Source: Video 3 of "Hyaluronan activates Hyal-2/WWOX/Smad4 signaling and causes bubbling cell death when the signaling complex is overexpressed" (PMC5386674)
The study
The authors treat cultured cells with high molecular weight hyaluronan (HA) and test how the proteins Hyal-2, WWOX, Smad4 and p53 interact.

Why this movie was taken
It is one of a set of time-lapse three-protein FRET recordings in human prostate cancer DU145 cells, transiently transfected, cultured overnight, then given HA (25 μg/ml). If it is Video 3, the cells carry ECFP-Smad4, EGFP-tagged dominant-negative WWOX (K28T/D29V) and DsRed-monomer-p53; other videos use other combinations. Energy passing from ECFP to EGFP to DsRed is the readout of interaction. The legend calls the data FRETc; the colour bar reads DeltaF/F, from black/purple (low, -1) to yellow/white (high, 64,535). Single panel; the red circle is labelled ROI 1. The printed clock runs from about 0 to 1140 min; the legend says one picture per 20 min, but 77 frames over this span suggest about 15 min. Scale bar 50 µm.

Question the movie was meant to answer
Does a FRET signal appear in cells with this construct set after HA, and if so when and where?

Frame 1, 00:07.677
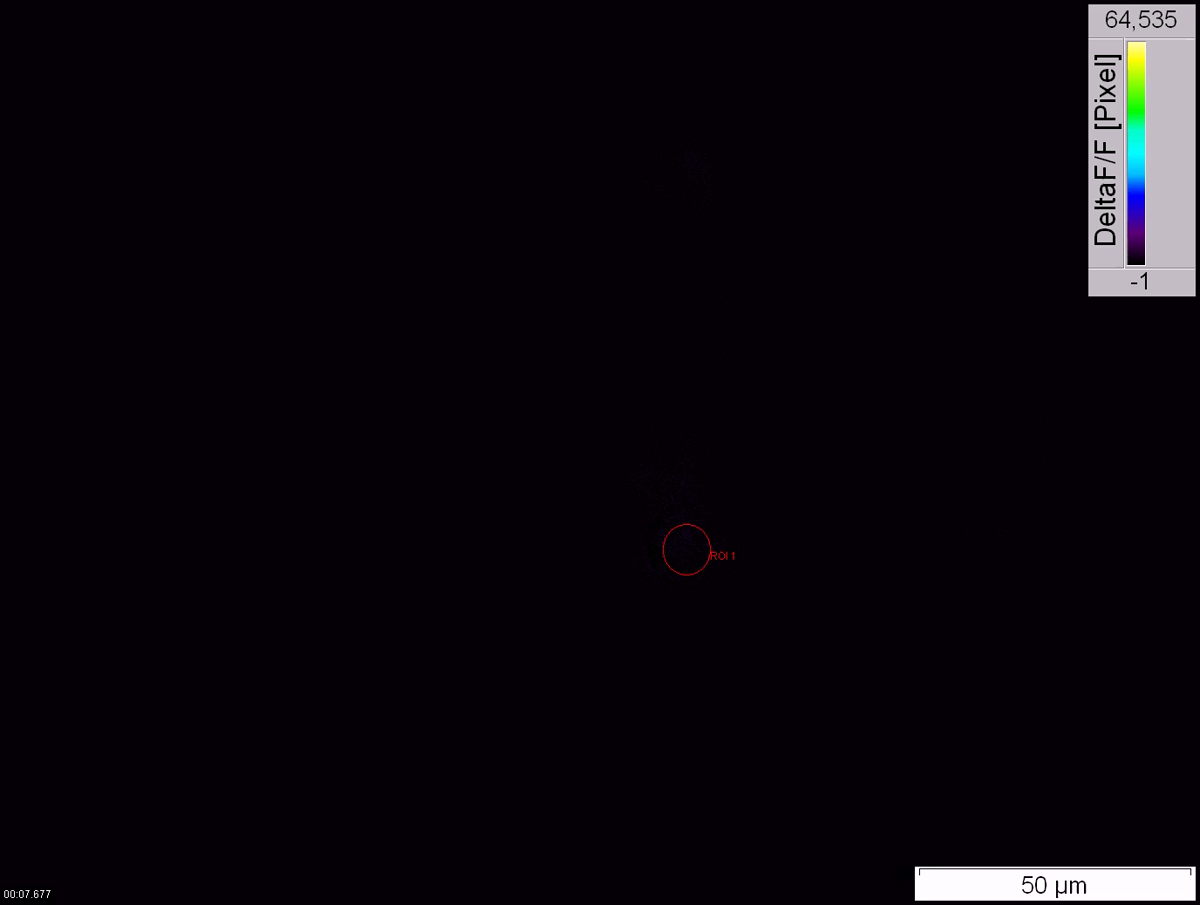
The system is a field of DU145 prostate cancer cells, probably carrying ECFP-Smad4, a dominant-negative EGFP-WWOX and DsRed-p53, now exposed to high molecular weight hyaluronan. In other work, hyaluronan acts through surface receptors such as CD44 and Hyal-2, and the first WW domain of WWOX binds Hyal-2 and Smad4 (PMC5138198). With normal WWOX, hyaluronan builds a Smad4/WWOX/p53 complex that stays in the cytoplasm and causes membrane blebbing without death (PMC5138198); dominant-negative WWOX abolishes that signal (PMC5864757). The K28T/D29V changes lie in the first WW domain, so these cells are expected not to form the complex. Energy can pass from ECFP through EGFP to DsRed only when the tags lie within about 10 nm.

At the start the cells give almost no FRET signal: only very faint, grainy patches stand out, in and beside ROI 1 and in a second area farther away, probably transfected cells. Because DeltaF/F is normally measured against a baseline, a near-zero start may be built in and says nothing about how many complexes already exist. Cell outlines and nuclei are not visible, so the compartment under ROI 1 is unknown.

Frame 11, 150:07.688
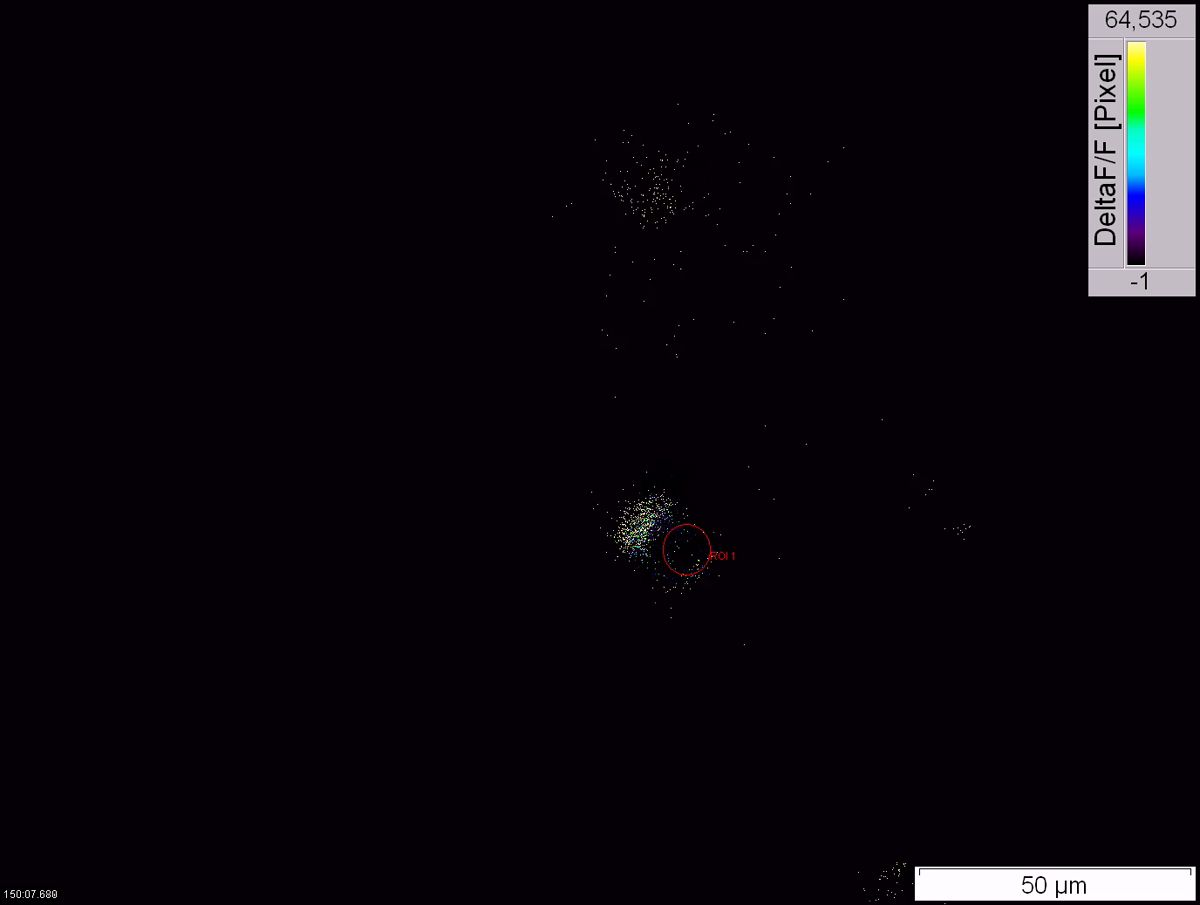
The DU145 cells jump from almost no signal to bright patches between 30 and 45 min, but this step marks the end of the baseline and cannot be dated as a response to hyaluronan. The first three pictures stay near zero, with different faint pixels in each, as expected if they define the zero. Other recordings in this study jump at the same picture, including a mutant-p53 control reported as not signaling. The legend for the presumed construct set likewise reports no signaling. The patches therefore show where fluorescence exceeds its own baseline, not that the three proteins met.

The cell at ROI 1 first signals both inside the circle and beside it; by 150 min its signal is a compact patch about 10 µm wide just outside, while ROI 1 has only scattered pixels. A more distant cell keeps a weaker, grainy signal. A patch between them appears at 120 min only, and another comes and goes at the field border; the authors attribute such false positives to floating dead cells.

DeltaF/F becomes huge where the baseline was nearly zero, so a cell shifting into previously dark space could produce the bright patch without new binding. The shift out of ROI 1 cannot be read as protein relocation, nor assigned to nucleus or cytoplasm.

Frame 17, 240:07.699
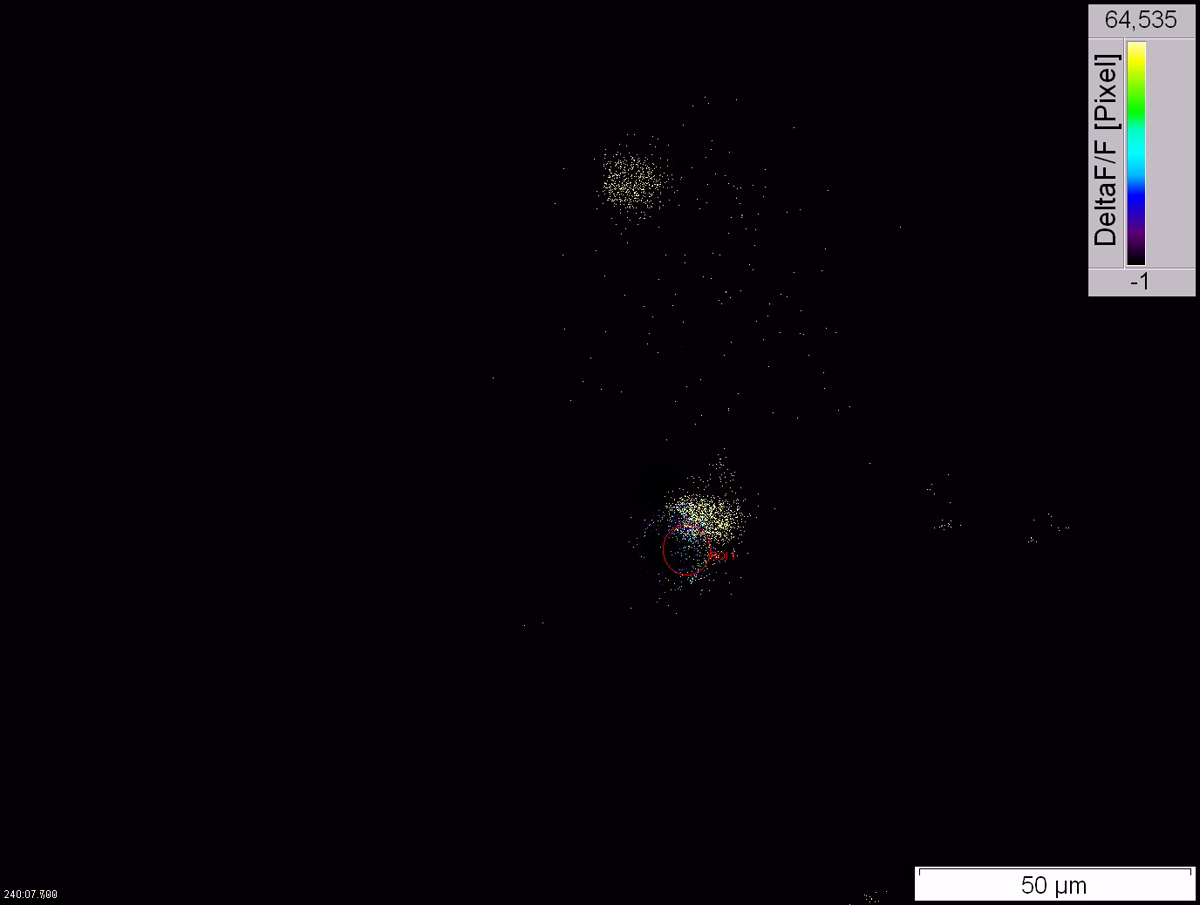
The ROI 1 cell crawls or swings its body over roughly 10 µm, mostly after 195 min, and its signal goes with it; persistence through 240 min therefore tracks a cell and does not show a lasting three-protein complex. The signal stays on one flank until about 180 min, spreads into an arc over the circle by 210 min, then gathers on the opposite flank, overlapping the circle's upper edge. Lower values toward the circle and the highest values outside it fit the earlier caution: ΔF/F is inflated where the cell enters space that was dark at baseline.

The distant cell's signal becomes denser and gathers into a round patch about 10 µm wide. Cell rounding, better focus or nuclear accumulation of the tagged proteins could each produce this, and without a nuclear or membrane marker they cannot be separated.

The border patch, seen on and off since 45 min, flares at 195 min and fades again, which suits a loosely attached or floating cell better than one passing once.

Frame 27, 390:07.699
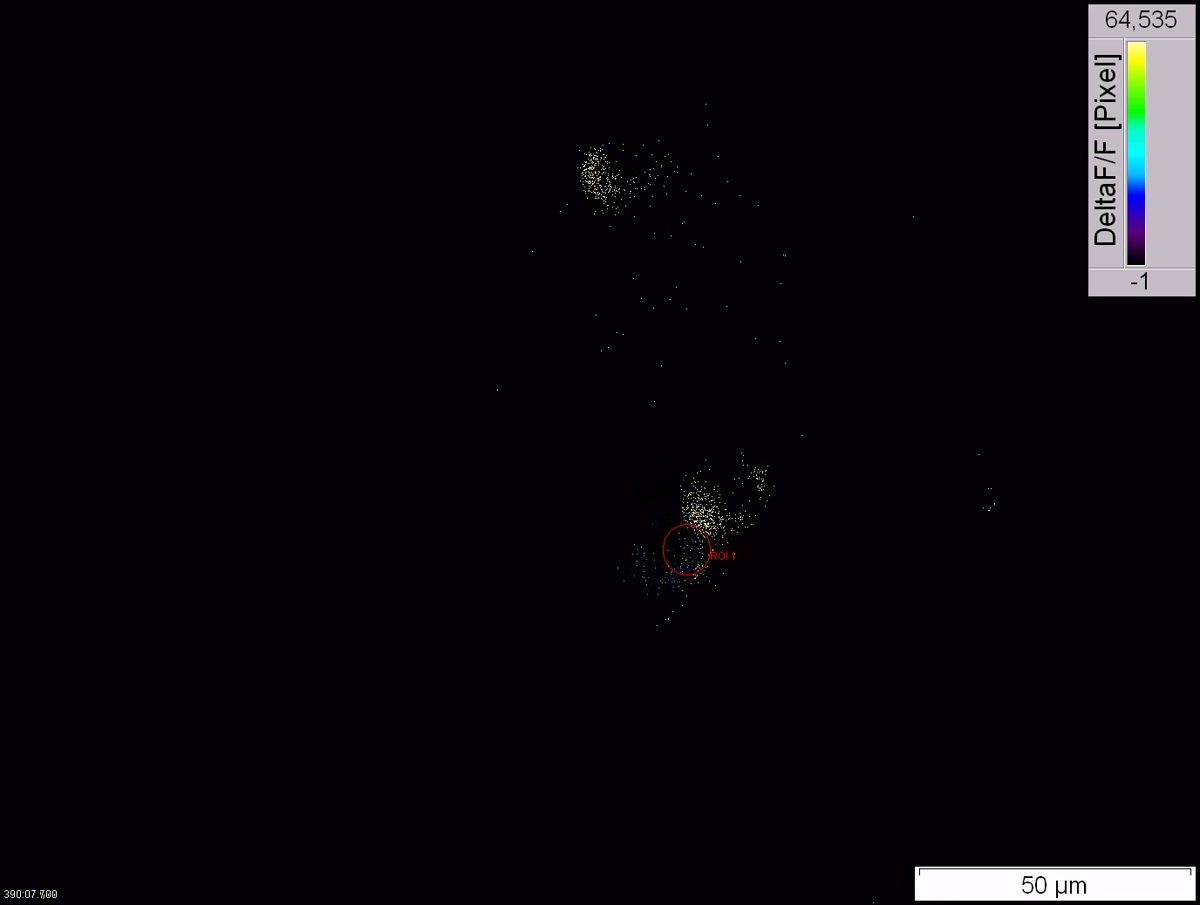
The ROI 1 cell has left part of the ground it covered in the opening pictures, where a growing area now lies below its own baseline; this is direct evidence of displacement and needs no change in binding. Its remaining signal falls by about half between 315 and 360 min and then stays low. A compact patch remains beside the circle, with low values on the circle's other side. A sparse cluster about 10 µm farther out could be a protrusion or a neighbouring cell.

The distant cell shifts about 5 µm outward after 330 min, and its round signal narrows into a crescent on its outward side. Movement into space dark at baseline would favour that edge; a real polarised complex is less likely but not excluded.

Scattered signal between the cells also declines, so a focus change could contribute to the loss. Steady bleaching alone fits the fairly quick drop poorly. The border patch returns between 255 and 270 min and at 315 min, so the object there lingers or drifts back.

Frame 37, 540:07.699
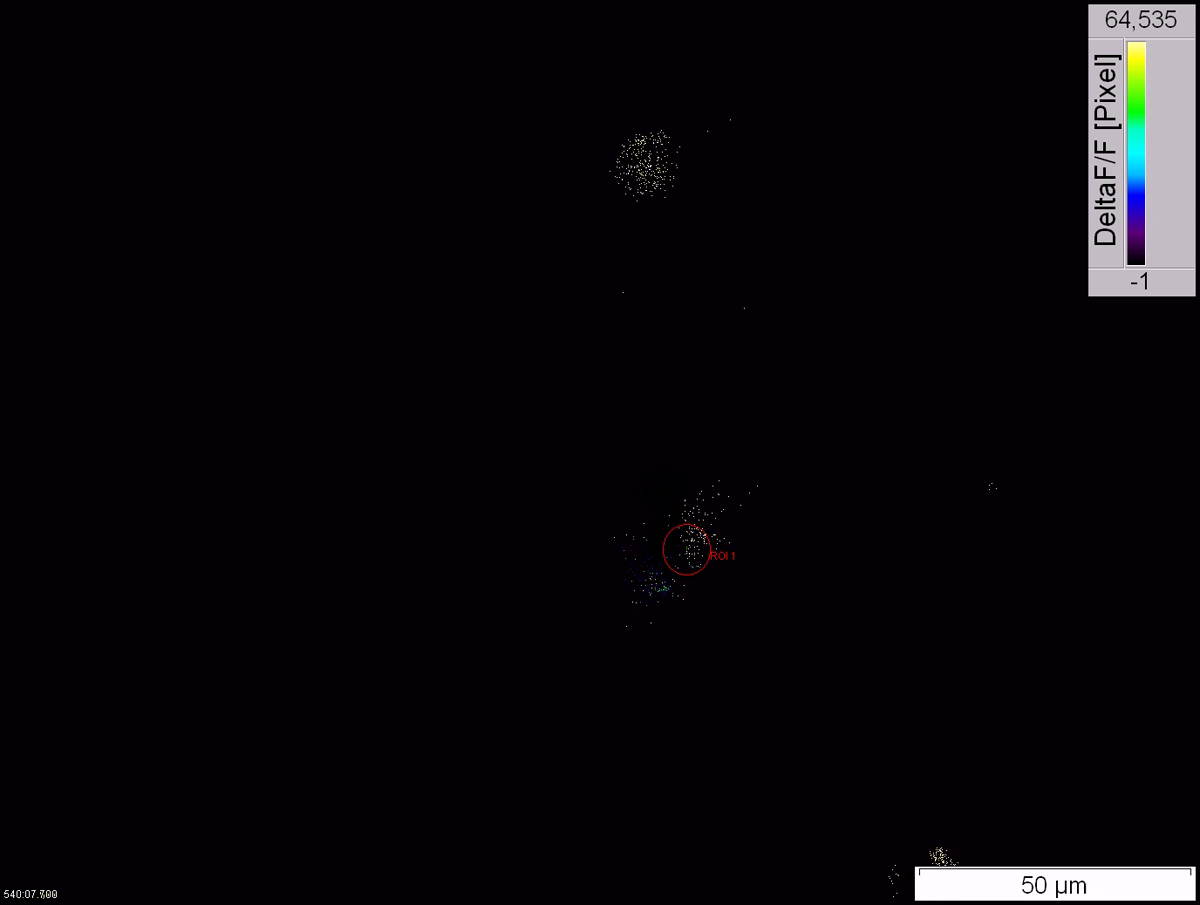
The two main DU145 cells now part company: the ROI 1 cell loses most of its signal, while the distant cell only flickers, so a common fall in three-protein association is not supported. The ROI 1 cell keeps its compact patch through about 465 min, thins, then roughly halves at 510 min; by 540 min only sparse pixels remain, some now inside the circle. The distant cell also halves at 510 min but recovers within 15 min, before dipping again at 540 min. A brief focus or detection change could explain the shared dip; the lasting loss in the ROI 1 cell more probably reflects its own shape, position or focus.

The distant cell switches repeatedly between a disc about 11 µm wide and an outward crescent: a disc at 435 min, a crescent at 450 min, a disc from 465 to 495 min, a crescent at 510 min and a disc again by 525 min. Such rapid reversals argue against the stable polarised complex considered earlier and suit a cell rocking in place.

Low values persist in and beside ROI 1, so part of that cell probably still covers its baseline position. The border object keeps coming and going.

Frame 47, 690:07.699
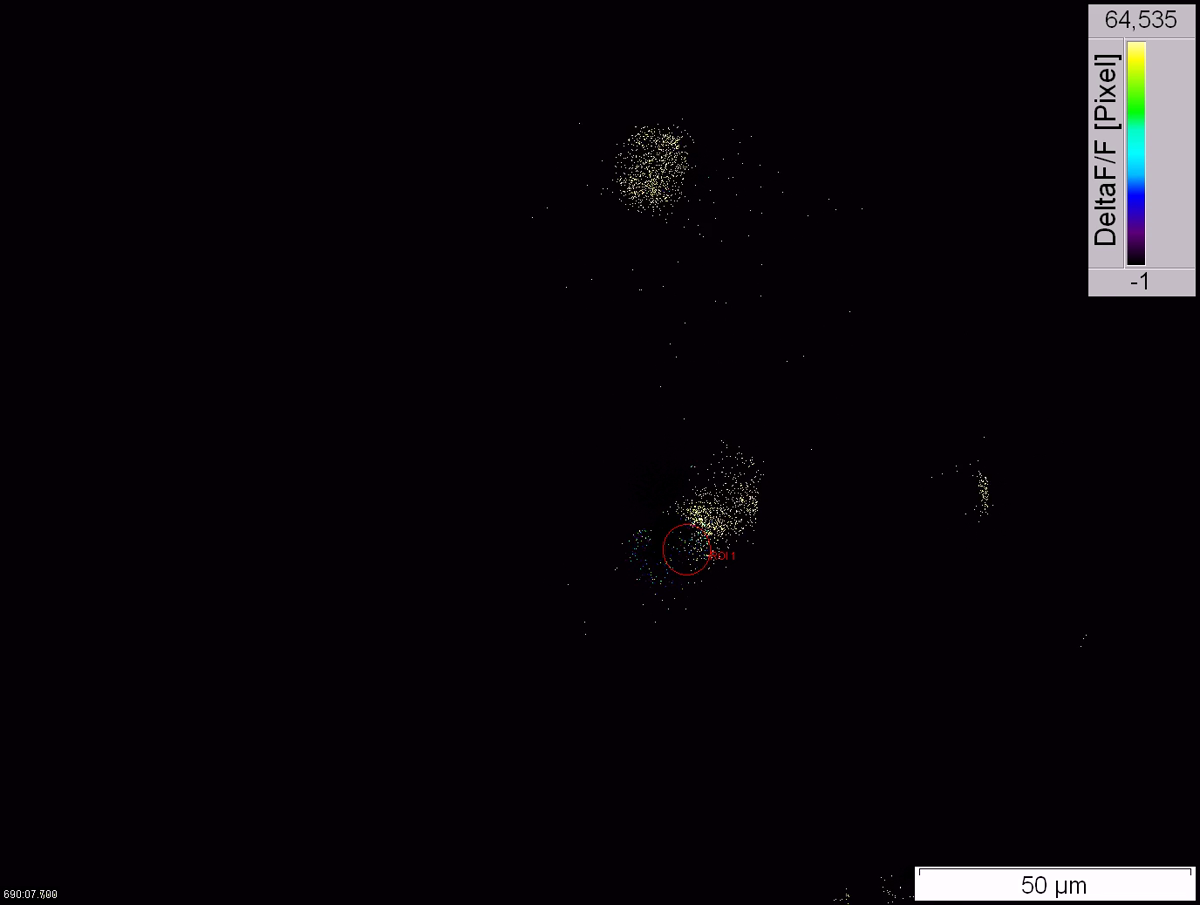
Both main DU145 cells brighten together, mostly between 660 and 690 min, while stray signal around them returns over the same pictures; a shared focus or detection change explains this better than renewed three-protein binding. The ROI 1 cell leaves the circle almost empty by 615 min, when its signal gathers about 16 µm from the circle's centre. The signal then thickens there through 660 min and by 690 min reaches back to the circle's edge, where it is densest. This out-and-back course over tens of minutes suits a cell extending and then swinging or spreading its body. Low values on the circle's other side suggest that part of the cell stays near its baseline position.

The distant cell's disc fluctuates without a trend until about 660 min, then nearly doubles its lit area in 30 min and lengthens to roughly 13 by 16 µm. Cell spreading could add to this.

A narrow strip becomes clear by 690 min well to one side of ROI 1, where faint specks had come and gone before, perhaps the edge of another cell.

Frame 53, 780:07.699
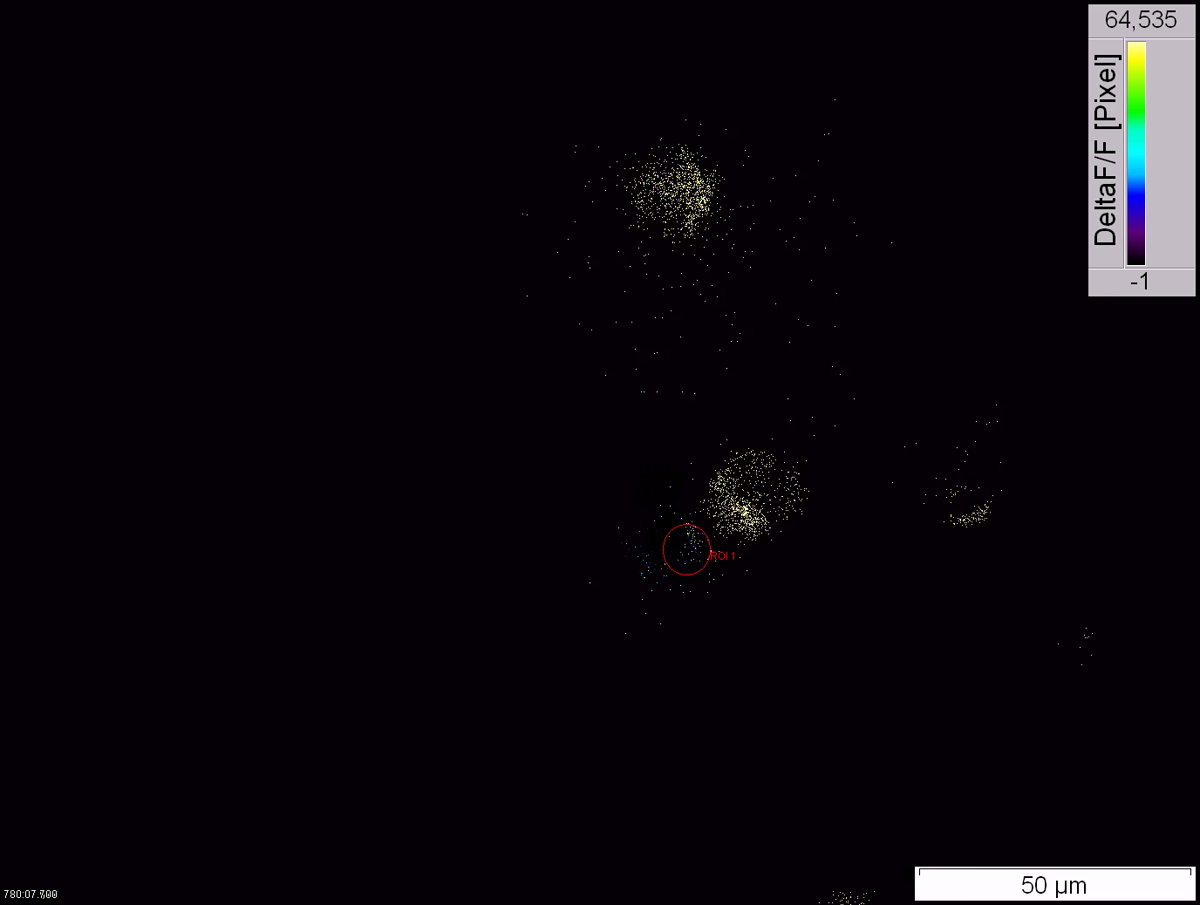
The DU145 cells change shape and place and carry their signal with them, so the patches mark moving cell bodies; they give no measure of how much three-protein complex is present. The ROI 1 cell thins briefly at 705 min, refills by 735 min, then rounds into a disc about 17 µm wide, centred roughly 6 µm farther from the circle. Its signal is denser on the side facing ROI 1 and sparser inside. A nucleus with less of the tagged proteins could explain that, but so could uneven cell thickness or the baseline effect.

The distant cell's disc shifts about 5 µm, mostly after 735 min, partly toward the ROI 1 cell. The narrow strip tilts and curves into a crescent with faint signal beside it, supporting the idea of another cell's edge. These cells move in different directions, so stage drift alone cannot explain it.

Low values in ROI 1 persist. Stray signal between the cells grows from 735 min, so detection is probably changing too, and small intensity gains cannot be read as new binding.

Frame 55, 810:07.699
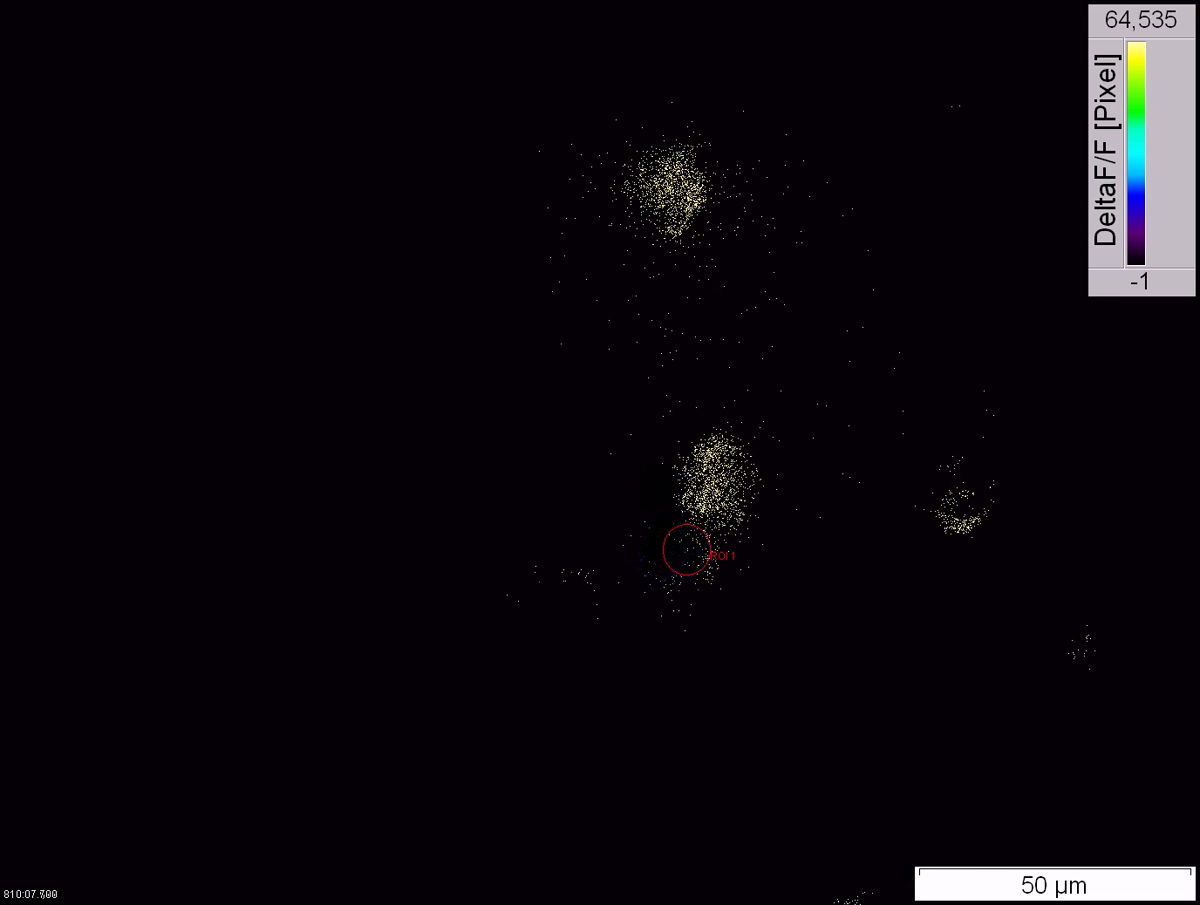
The ROI 1 cell changes shape and moves back alongside the circle, taking its signal with it. Its broad disc fills unevenly by 795 min, then becomes a compact oval about 12 by 18 µm by 810 min, centred roughly 6 µm from its former position. The sparse interior disappears within 30 min, which weakens the earlier idea of a nucleus with less tagged protein. The cell body contracting or turning is more likely.

The signal rises in both main cells at once, by about 40% in the ROI 1 cell and a quarter in the distant cell, which ends within 2 µm of where it began. A common rise in separate cells fits added thickness as they round, or better focus or detection, at least as well as new binding.

The neighbour's crescent thickens and gains faint signal around a partial ring about 10 µm across, further supporting a cell margin. A sparse cluster appears about 20 µm from ROI 1, on the side away from this neighbour, possibly a protrusion or another cell. ROI 1 itself stays sparse and low.

